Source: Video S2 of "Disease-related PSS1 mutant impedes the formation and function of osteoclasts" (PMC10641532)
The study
PSS1 is an enzyme that makes the membrane lipid phosphatidylserine. Dominant PSS1 mutations that escape feedback inhibition occur in Lenz-Majewski syndrome, which includes abnormally dense bone. The authors express normal or mutant PSS1 in osteoclasts, the bone-resorbing cells, and examine their formation, activity, actin cytoskeleton and lipids.

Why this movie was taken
F-actin in osteoclasts is organised into podosomes (a dense actin core with a sparser actin cloud), which can group into clusters, rings or belts. Mouse bone marrow cells were differentiated with MCSF and RANKL on collagen-coated glass and transduced with Lifeact-FusionRed, an F-actin marker, and PSS1-LMS-GFP (the Q353R mutant). The single greyscale panel presumably shows Lifeact; no separate GFP channel is visible. Confocal imaging at 37°C, one image per minute for 60 min; file frames are repeated, so only about 62 are distinct. No clock is printed. Scale bar 10 µm. Video S1 is the companion without the mutant.

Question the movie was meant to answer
How are podosome clusters arranged in osteoclasts expressing mutant PSS1, and how, if at all, do they change over an hour?

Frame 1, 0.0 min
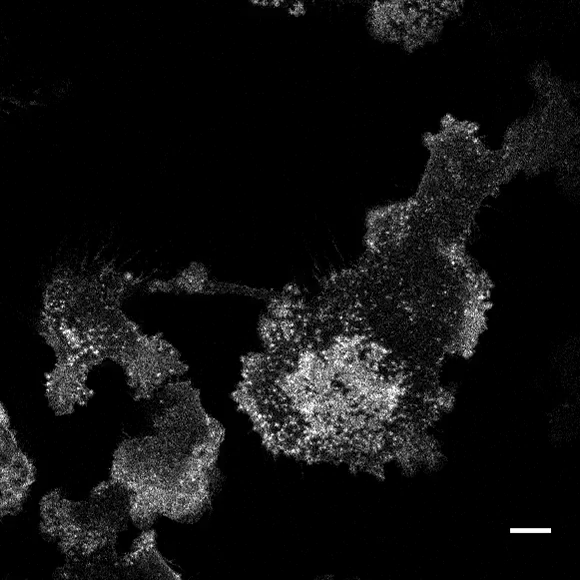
Osteoclasts form when RANKL-driven macrophage precursors fuse into large cells that grip and resorb bone through podosomes: Arp2/3-built actin cores, each wrapped in a looser actin cloud anchored by integrins. In other work, single podosomes turn over within minutes, while the population passes from clusters to expanding rings to a peripheral belt, or on bone the sealing zone. Phosphatidylserine on the inner membrane leaflet recruits proteins that could steer this actin, so unrestrained PSS1 might alter the pattern; this hour tests whether clusters disperse, move or become rings.

At the start, the largest cell holds its Lifeact-labelled F-actin mainly in one dense, irregular cluster about 30 µm across, broken by small gaps but not opened into a ring. Scattered puncta, probably individual podosomes, surround it out to a ruffled, scalloped margin, and no continuous belt encloses the cell. A smaller neighbour carries short rows of bright puncta above a concave edge, with fine retraction fibres or filopodia on its far side, while a thin process spans the gap toward the large cell. Other cells show diffuse actin with few resolved cores, so the cells differ in podosome organisation. One frame cannot show whether the cluster is stable, nor, without the GFP channel, how much mutant each cell expresses.

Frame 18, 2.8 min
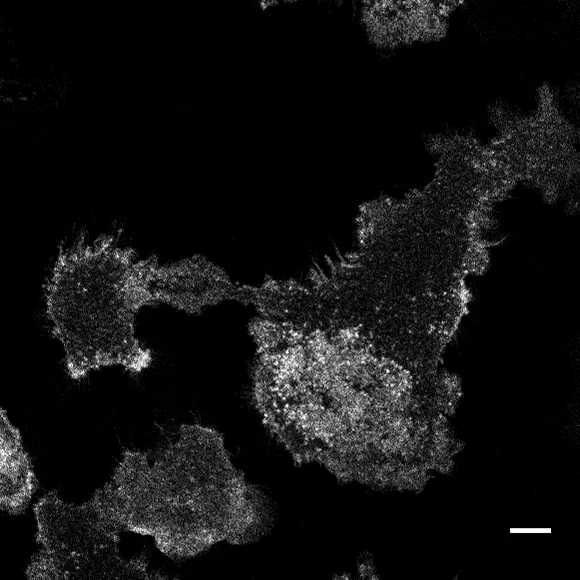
Podosomes are turning over quickly while the large osteoclast keeps its cluster, which spreads and thins slightly rather than growing. Dense F-actin reaches toward the margin facing the small neighbour, and that margin draws inward about 4-5 µm, so the strip of scattered puncta between them nearly vanishes. The cluster widens from about 26 to 29 µm, but its mean F-actin falls by about a tenth and its dense area stays near 500 µm². Local assembly at its edge and crowding by edge retraction, with core loss elsewhere, probably explain this. Its small gaps have not joined into a ring. On the opposite flank, a broad actin-rich lobe has thinned to a narrow rim. The arm's tip loses its bright cap while the dimmer lobe beyond gains actin and its neck broadens from about 12 to 17 µm; this could be the cell's own lamella or a joining cell.

The smaller neighbour dismantles its podosome rows within about two minutes and retracts two lobes. Their tips briefly brighten as they shrink, probably because actomyosin contraction compacts actin or thickens the tips. Meanwhile its process broadens from a strand into a flat sheet, probably through Arp2/3-driven spreading; whether the two cells have fused is unclear. The cell below withdraws its upper edge about 10 µm, leaving fine fibres, but spreads a dim lamella on its far side, so it shifts rather than simply shrinking.

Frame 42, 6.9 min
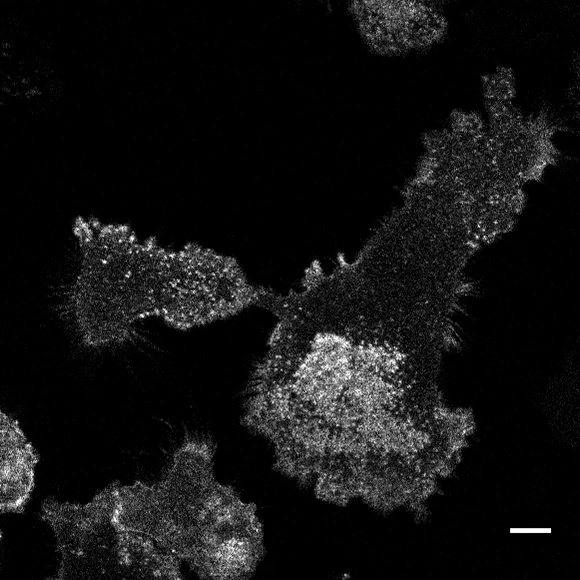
The large osteoclast is thickening its cluster while stripping podosomes from one side, so the spread toward the margin facing the small neighbour was short-lived. On that flank, dense F-actin breaks into separate puncta by 4.8 min and largely clears by 6.2 min, leaving sparse cores and retraction fibres. The remaining cluster fills its gaps: its dense area grows from about 490 to 630 µm² and its mean F-actin rises by about a tenth. The base margin beyond it, away from the cell's long arm, spreads about 5 µm. Local core disassembly with new assembly elsewhere probably explains this better than the whole patch sliding, but individual cores cannot be tracked at one-minute sampling. No ring has formed. The arm changes most: its neck with the dimmer distal lobe widens to about 40 µm by 4.8 min, and the two become one broad, punctate arm by 6.9 min. The cell may have flattened its own lamella or taken in another cell; no boundary is visible at the neck to decide.

The smaller cell shows a similar polarity: its rear withdraws several micrometres, trailing fibres, while its sheet advances toward the large cell and fills with podosome-like puncta. The thin bridge persists, without visible broad fusion. The cell below retracts further and gains a bright actin patch by 6.9 min, possibly a new cluster or a ruffle.

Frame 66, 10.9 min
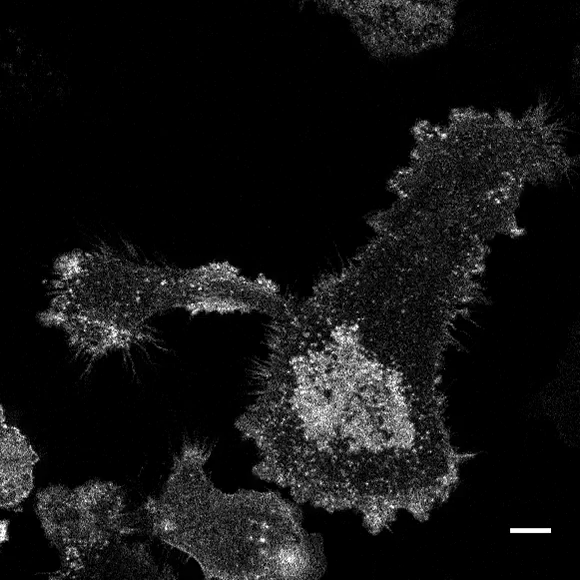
The large osteoclast is consolidating its podosomes into a sharply bounded cluster rather than spreading them outward. Dense F-actin that had graded toward the near margin thins by 8.9 min to scattered puncta, while the core stays in place at about 30 µm across. Probably cores outside the cluster disassemble faster than they are replaced, though a small focus shift could sharpen the boundary. On the arm-facing side, a notch opens between two lobes at 8.2-8.9 min, and that edge is then trimmed to an oblique border. Small gaps reopen inside the cluster without merging into a ring.

The margins change faster than the cluster: the long arm loses its tip projection but ruffles along its flanks. The small neighbour narrows, and its puncta-filled sheet gives way to actin-rich edges while its rear gains new bright patches. The cell below advances about 14 µm; its bright patches shift or fade within a minute or two, favouring ruffles over a stable cluster.

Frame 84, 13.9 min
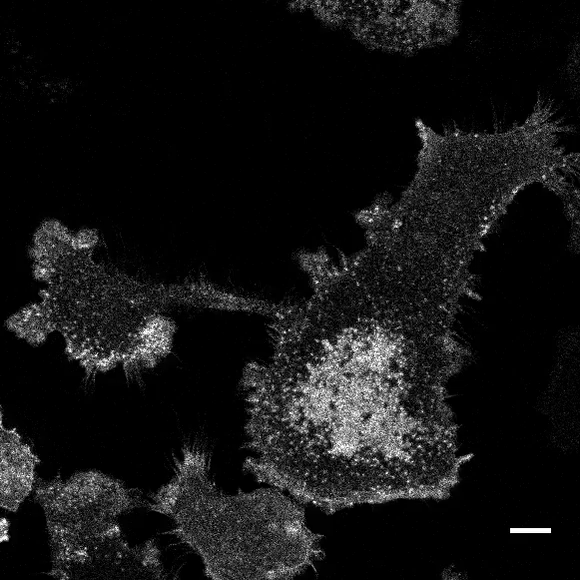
The large osteoclast enlarges and thickens its podosome cluster while the border frays, so the sharp outline seen earlier was temporary but the patch itself was not weakened. Its dense area rises from about 615 to a peak near 720 µm² at 12.9 min, then about 680 µm², and the mean F-actin in its densest part increases by roughly a tenth. The sides facing the small neighbour and the base margin fray into separate puncta, while dense actin fills in toward the base of the long arm. Net core assembly, uneven around the border, probably reshapes the patch, still without a ring. The base margin loses its scallops, draws in about 5 µm and becomes a straight actin-lined edge by 13.9 min, suggesting a contractile, tension-bearing bundle rather than a podosome belt; contact with the cell below at one corner could also contribute. The arm's flank away from the small neighbour turns concave, while new lobes sprout on the flank facing it.

The small neighbour reverses its polarity: the sheet facing the large cell collapses to a strand while its former rear pushes out lobes. There, a punctate patch forms by 11.9 min, splits by 12.9 min, then clears inside to leave an actin-rich edge arc. Inner disassembly with outer assembly could produce this, though ruffling may contribute. The cell below loses its bright patches, again favouring transient structures.

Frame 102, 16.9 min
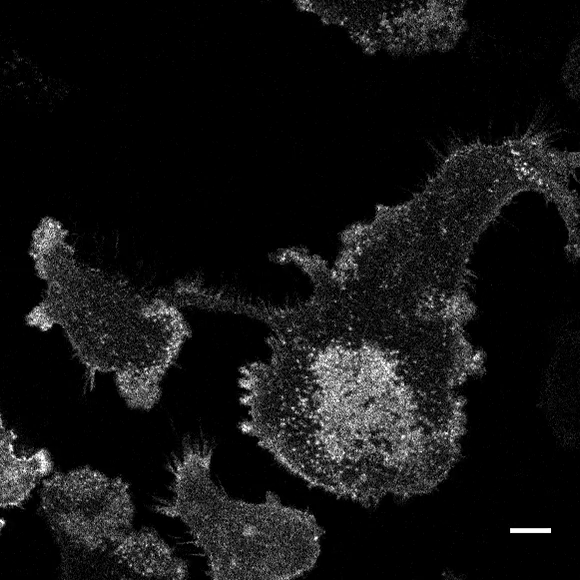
The large osteoclast prunes podosomes from its cluster's edges while keeping its centre. Dense F-actin retreats about 5 µm from both the side facing the small neighbour and the base of the long arm, reversing the recent infilling there. Scattered cores remain beside the former, suggesting that dense zones thin by losing some podosomes before others. The interior gaps largely fill, again arguing against ring formation.

The straight actin edge thins and rounds as its corners withdraw, consistent with a contractile bundle releasing tension, though tension is not measured. The arm narrows, loses puncta along its concave edge and gains a short row near its tip by 16.9 min. Another punctate patch appears on the cell's flank by 15.9 min, perhaps new podosomes or a ruffle.

In the small neighbour, the patch beside the bridge hollows into a thin edge arc while an adjacent lobe extends about 10 µm and the opposite lobes shrink. Two patches in the cell below brighten at 14.9 min and largely fade one minute later, showing how brief actin assembly outside the main cluster can be.

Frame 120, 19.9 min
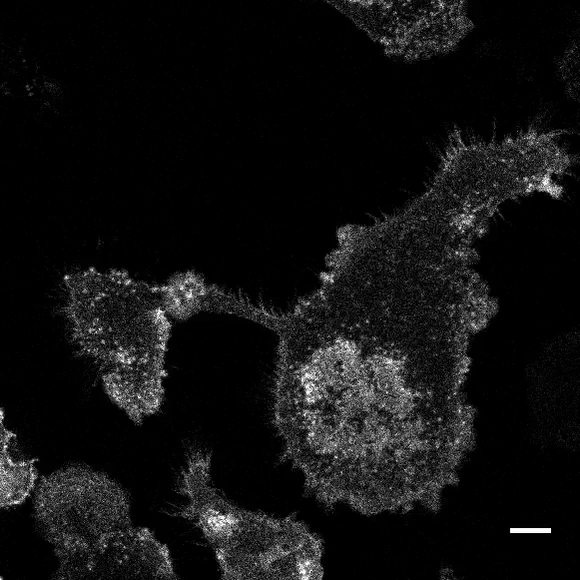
The large osteoclast keeps its podosome cluster in place but thins it, while pulling in the margin beside it. Mean F-actin in the cluster falls by about a fifth, in the centre as well as at the edges, so cores are probably disappearing faster than they are replaced. Neighbouring cells do not dim; a small focus shift under this cell may add to the effect near 19.9 min. The flank facing the small neighbour withdraws about 9 µm, losing its bright projections and leaving fine retraction fibres. The cluster border there shifts outward only about 3 µm as the fringe of separate puncta joins or disappears, so edge retraction and local assembly probably both narrow the gap. Small interior gaps reopen without forming a ring. The arm also shortens: its tip branches retract and its recent row of puncta is lost, leaving a compact actin-rich tip, while the base margin regains scallops.

The small neighbour retracts its far-side lobes by 18.9 min, one tip brightening first, as in earlier retractions. Puncta, probably new podosomes, appear across its body at 18.9 min, then thin centrally within a minute. Meanwhile the bridge base swells into a punctate lobe about 9 µm across, perhaps renewed spreading toward the large cell; fusion is still not visible.

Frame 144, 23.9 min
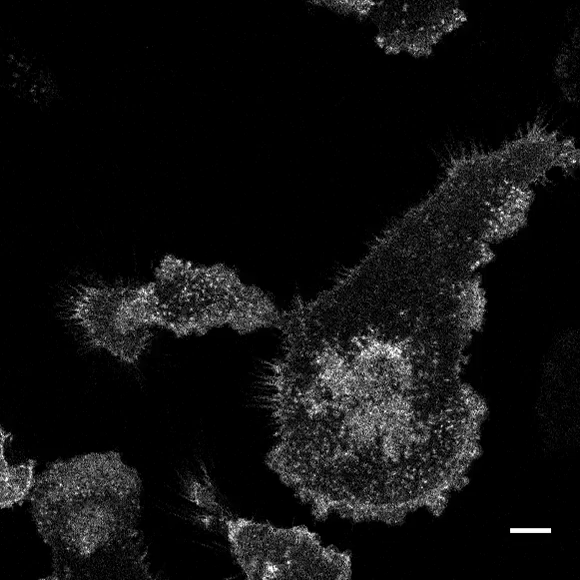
The large osteoclast brings its podosome cluster to its thinnest state so far and splits it on the side facing the small neighbour. Mean F-actin in the cluster reaches a low at 21.9-22.9 min, more than a third below its value at about 15 min, then begins to recover by 23.9 min. A cleft opens by 21.2 min, isolates a bright strip by 21.9 min, and that strip breaks into puncta by 23.9 min. The centre thins but never clears, so a general fall in core number or actin content with uneven local disassembly fits better than ring expansion. Other cells keep their brightness, though the large cell's puncta look softer near the low, so focus may exaggerate it. The base margin meanwhile spreads about 3-4 µm at its two corners, and scattered puncta populate the widened zone; they look sharper at 23.9 min, perhaps partly from focus. The arm's outer flank smooths as its lobes retract, while its opposite flank builds a punctate patch about 10 µm across.

The small neighbour moves toward the large cell: its bridge lobe grows from about 9 to 30 µm long and gains podosome-like puncta, while its rear lobe brightens at 21.9 min and withdraws about 15 µm in all. This confirms the renewed spreading suspected earlier, but the contact remains narrow, without visible fusion. The cell below loses its bright patch and retracts, leaving fibres.

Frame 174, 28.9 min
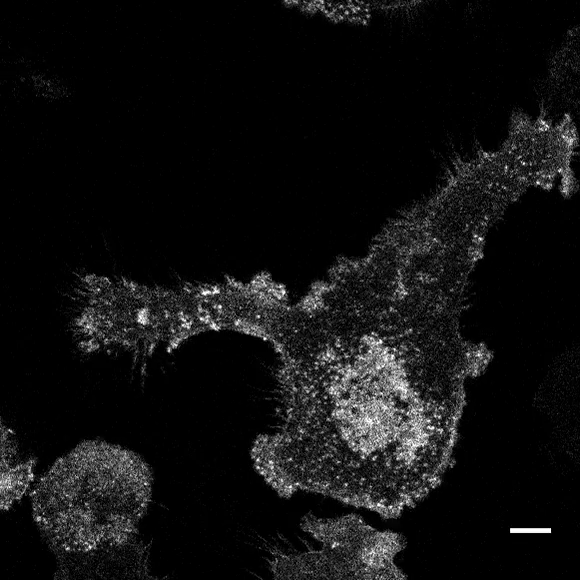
The large osteoclast repairs its podosome cluster, then prunes it again, so the cleft described earlier was transient. Dense F-actin closes into a compact oval by 25.6 min, fissures at 27.2-28.1 min, and by 28.9 min has lost about 5-7 µm from the side facing the small neighbour, where separate cores remain. Its centre stays filled, so local turnover within a persistent cluster still fits better than ring formation.

The small neighbour widens its contact from a narrow tip to roughly 10 µm from 27.2 min, and its concave actin edge now runs continuously into the large cell's flank. This could be early fusion, but close overlap would look similar without a membrane or cytoplasmic marker. Its puncta coarsen into bright clumps as the cell thins.

The cell below retracts, then sends a lobe to touch the large cell at 27.2-28.1 min before separating. The large cell's adjacent margin flattens and withdraws around then, perhaps a contact response, while the arm loses its punctate patch.

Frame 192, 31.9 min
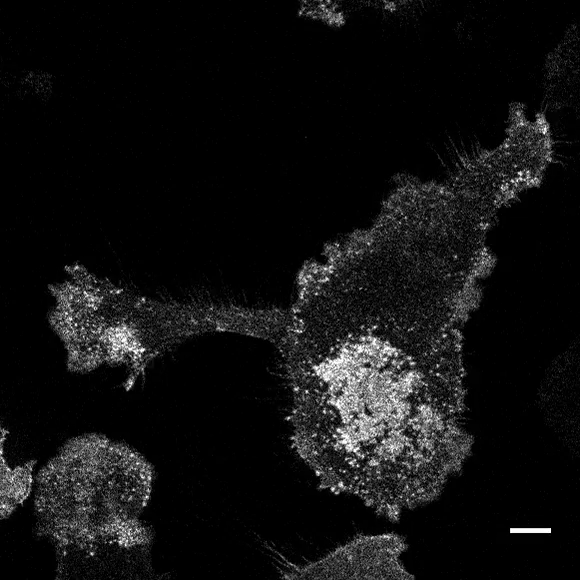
The large osteoclast rebuilds and enlarges its podosome cluster, on the side it had just pruned: dense F-actin regains about 4 µm toward the small neighbour by 30.9 min, while the opposite lower part loosens into separate puncta. The dense area grows by about a fifth, from about 500 to 600 µm², and its mean F-actin rises by about 15%, the densest state seen so far. Net core assembly, offset by some disassembly at the far edge, probably explains this; the centre stays filled. Puncta meanwhile clear from the zone between cluster and arm, sharpening that border.

The margin remodels independently. The corner lobe facing the small neighbour collapses by about 10 µm, mostly after 30.9 min, while the actin-lined edge on the opposite side gives way to a spreading lobe. The arm tip withdraws about 6 µm and gains podosome-like puncta, as broad lobes spread from its flanks.

The small neighbour reverses polarity again: its clumped puncta vanish near the large cell, its body thins to a strand fringed with fibres, and its far end spreads about 6 µm around a new bright patch. Puncta still mark the junction, weakening the early-fusion reading. The cell below retracts and loses its bright patch.

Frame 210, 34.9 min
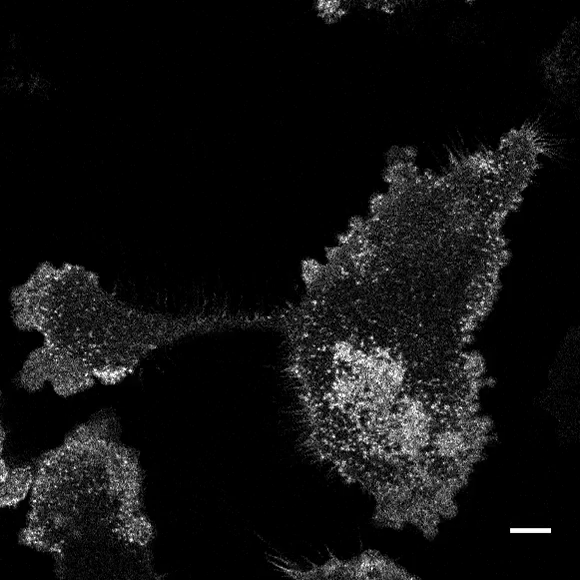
The large osteoclast is loosening its podosome cluster, mainly after 32.9 min. Dense F-actin recedes about 4 µm from the side facing the small neighbour, undoing the recent rebuilding there, and breaks into separate puncta. The dense area falls by more than a quarter and its mean F-actin by nearly a fifth. Two denser lobes remain, joined through a filled centre, so partial disassembly still fits better than ring formation. The remaining cores stand out more sharply as the cluster dims, so a focus shift is an unlikely cause. Meanwhile, the near margin and the flank away from the neighbour spread about 4-5 µm. Podosome-like puncta line part of that flank, a local band rather than a belt, while the arm tip withdraws, trailing fibres.

The small neighbour strengthens its reversed polarity. Its far end advances about 9 µm as two broad lobes, and its bright patch reshapes into a short edge strip. The bridge thins by about half, leaving fibres, which further weakens the early-fusion reading. The cell below this neighbour extends a dim, core-poor lobe about 5 µm, probably a lamellipodium driven by branched actin.

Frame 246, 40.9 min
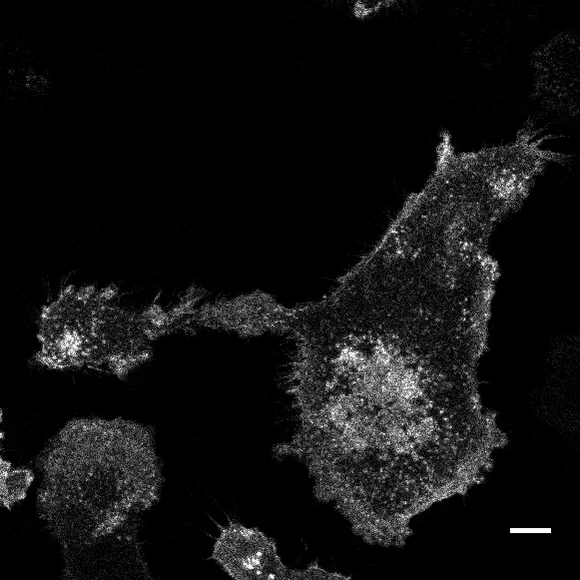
The large osteoclast reassembles its podosomes into a rounder cluster, so the loosening noted at 34.9 min was temporary. Its two oblique lobes merge by 39.9 min into a filled patch about 28 µm across, while dense F-actin on the side away from the neighbour thins to separate puncta. Offset assembly and disassembly again probably reshape the patch without opening a ring. From about 36.9 min, the arm's scalloped outer flank withdraws up to about 8 µm and becomes a smooth, concave, actin-lined edge, probably a contractile bundle rather than a belt. Near the arm tip, a small punctate patch appears by 39.9 min and brightens.

The small neighbour reverses polarity once more: its far lobes brighten and retract, while the bridge swells into a sheet about 10 µm wide. Puncta appear in its body at 38.9 min and gather by 40.9 min into a bright patch, probably a new podosome cluster. The junction stays narrow, further weakening the fusion reading. The cell below rounds, and its diffuse actin patches shift within a minute.

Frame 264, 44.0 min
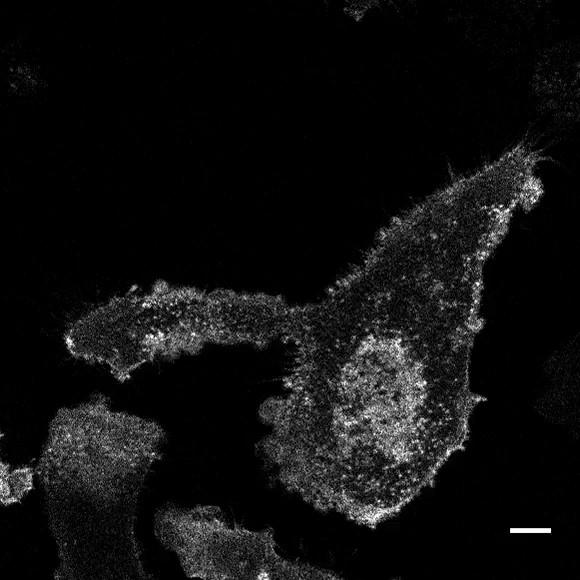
The large osteoclast trims its podosome cluster on both flanks, so the rounder patch was again brief. Dense F-actin narrows from about 28 to 22 µm by 43.0-44.0 min, leaving scattered cores on the side away from the neighbour; faster core loss at the edges probably explains this. Its centre stays filled, with no ring. The margin toward the neighbour spreads up to about 9 µm as dim, core-poor lobes while the opposite lower corner withdraws about 10 µm. The cluster does not follow, so edge protrusion and podosome retention appear partly independent. The arm's smooth outer edge bulges and sprouts fine protrusions, and puncta now line its other flank instead of the tip patch.

The small neighbour's new patch compacts at 41.9 min and almost vanishes by 43.0 min, so it was a short-lived assembly rather than a lasting cluster. Its far end retracts about 6 µm while its bridge broadens to about 14 µm, with new puncta at the base. The junction also widens to roughly 7 µm, making contact or fusion again unresolved.

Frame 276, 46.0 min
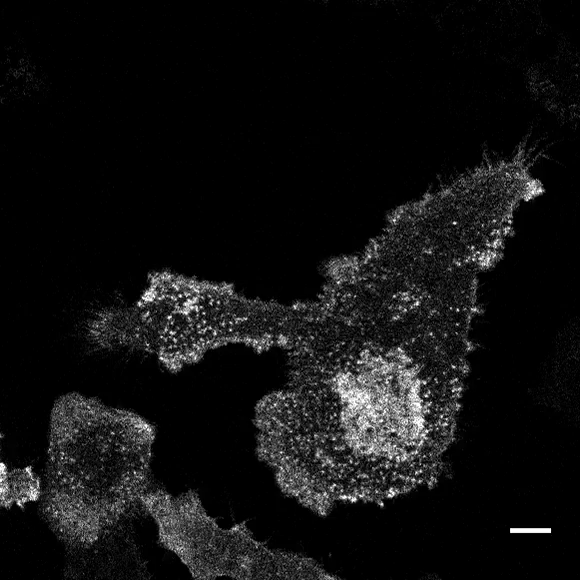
The large osteoclast packs its podosomes into a denser cluster while populating the ground around it. Gaps in the dense F-actin largely fill by 46.0 min, leaving a compact patch still about 22 µm wide, with no ring. The dim lobes facing the neighbour merge into one rounded lobe, which acquires scattered puncta by 46.0 min, consistent with branched-actin protrusion followed by podosome assembly. Puncta sharpen in several cells at once, however, so a small focus shift may exaggerate this gain. The near margin withdraws about 5 µm and its actin-rich edge breaks into puncta. A small punctate patch also appears between cluster and arm, while the arm's flank row condenses into a shorter patch.

The small neighbour retracts its far end by roughly 15 µm, leaving a faint, fibre-fringed tail, and concentrates puncta in its shortened body. Its junction now widens to about 10 µm without an obvious boundary, keeping fusion possible but unproven. Below, two other cells come into contact as one extends a lobe.

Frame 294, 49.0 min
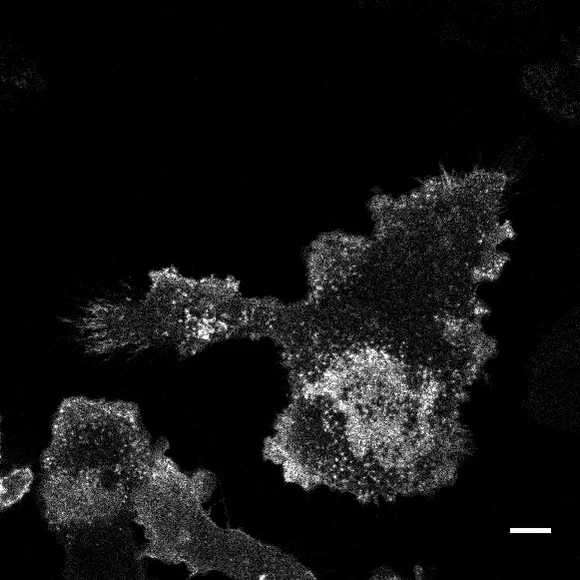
The large osteoclast re-expands its podosome cluster toward the neighbour while clearing the ground beside it. From 47.0 min, dense F-actin builds an arm about 8 µm out from the cluster's upper flank, and the far flank and base fill by a few micrometres, so the 46.0 min compaction was brief. The patch now looks looser and more mottled, probably because new cores join at the edges as others turn over.

In the rounded lobe, the puncta seen at 46.0 min largely vanish, leaving a dim pocket between cluster and an actin-rich, retracting margin. This pocket lies outside the cluster, whose centre stays filled, so it is not a podosome ring. The small patch between cluster and arm also disappears. The arm tip withdraws as its outer flank grows a broad, diffuse lobe, probably by branched-actin protrusion.

The small neighbour gathers its scattered puncta into one clump nearer the bridge and retracts its lower lobe, while its fibre-fringed tail fans out. The junction stays about 10 µm wide, so fusion remains unresolved.

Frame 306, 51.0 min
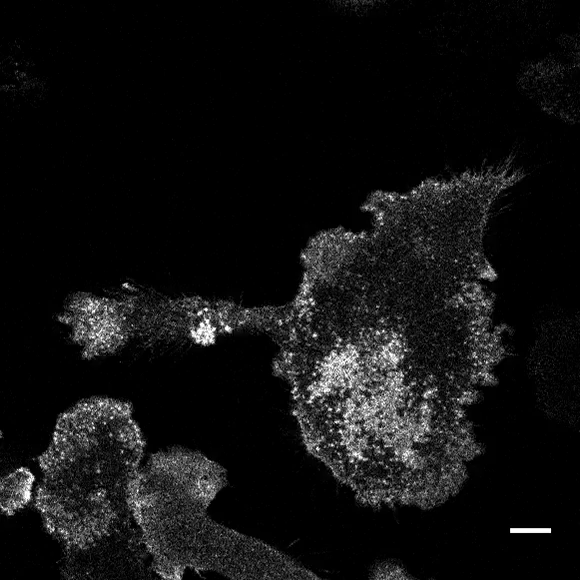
The large osteoclast loosens its podosome cluster while pulling in the margin beside it. The lower lobe facing the neighbour withdraws about 10 µm, mostly before 50.0 min, leaving a smooth edge that probably reflects rapid actomyosin contraction. This squeezes the dim pocket into a narrow strip of separate puncta. The dense F-actin opens gaps and by 51.0 min divides into two upper lobes above a mottled but filled centre, so uneven core turnover again fits better than ring formation. On the flank away from the neighbour, the arm loses its lobes and turns concave, while puncta populate the scalloped margin below.

The small neighbour compacts its clump into a bright patch about 6 µm across, probably tightly packed podosomes, as its surrounding lobes retract and leave fibres. Its fringed tail refills with actin by 51.0 min, suggesting renewed spreading there. The bridge thins to about 5-6 µm, again weakening the fusion reading. Below, the touching cells keep a visible boundary as one spreads a diffuse, core-poor lobe, probably a lamellipodium.

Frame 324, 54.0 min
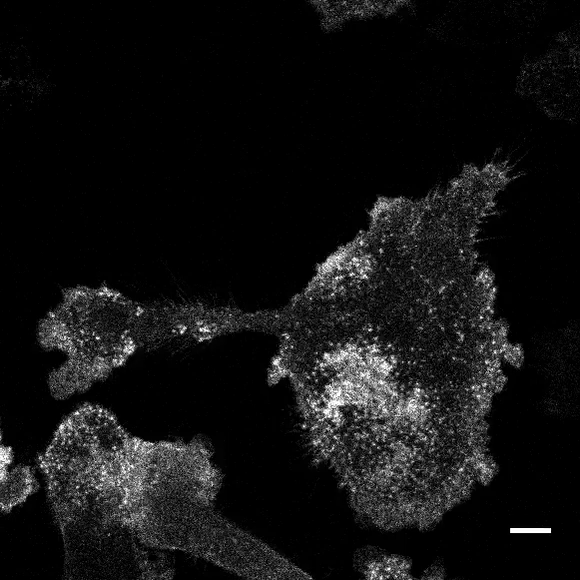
The large osteoclast concentrates its podosomes into the upper part of its cluster as the base disassembles. The two upper lobes join by 52.0-53.0 min into an oblique dense patch, while the lower half thins to separate puncta. A small gap opens at the patch's lower edge by 54.0 min, but nothing encircles it, so this is still uneven turnover rather than a ring. The base margin meanwhile spreads about 5 µm, away from the retained cluster. On the arm's outer flank, the diffuse lobe draws in to an oblique edge and gains a punctate patch about 12 µm long, probably new podosomes.

The small neighbour takes apart its compact patch: it resolves into spots, shrinks and leaves two small clumps. Its far end keeps spreading, sending one lobe out about 10 µm as puncta clear centrally and remain at the edges.

The two touching cells below lose their visible boundary by 54.0 min, with bright actin across the junction. Overlap or early fusion could explain this.

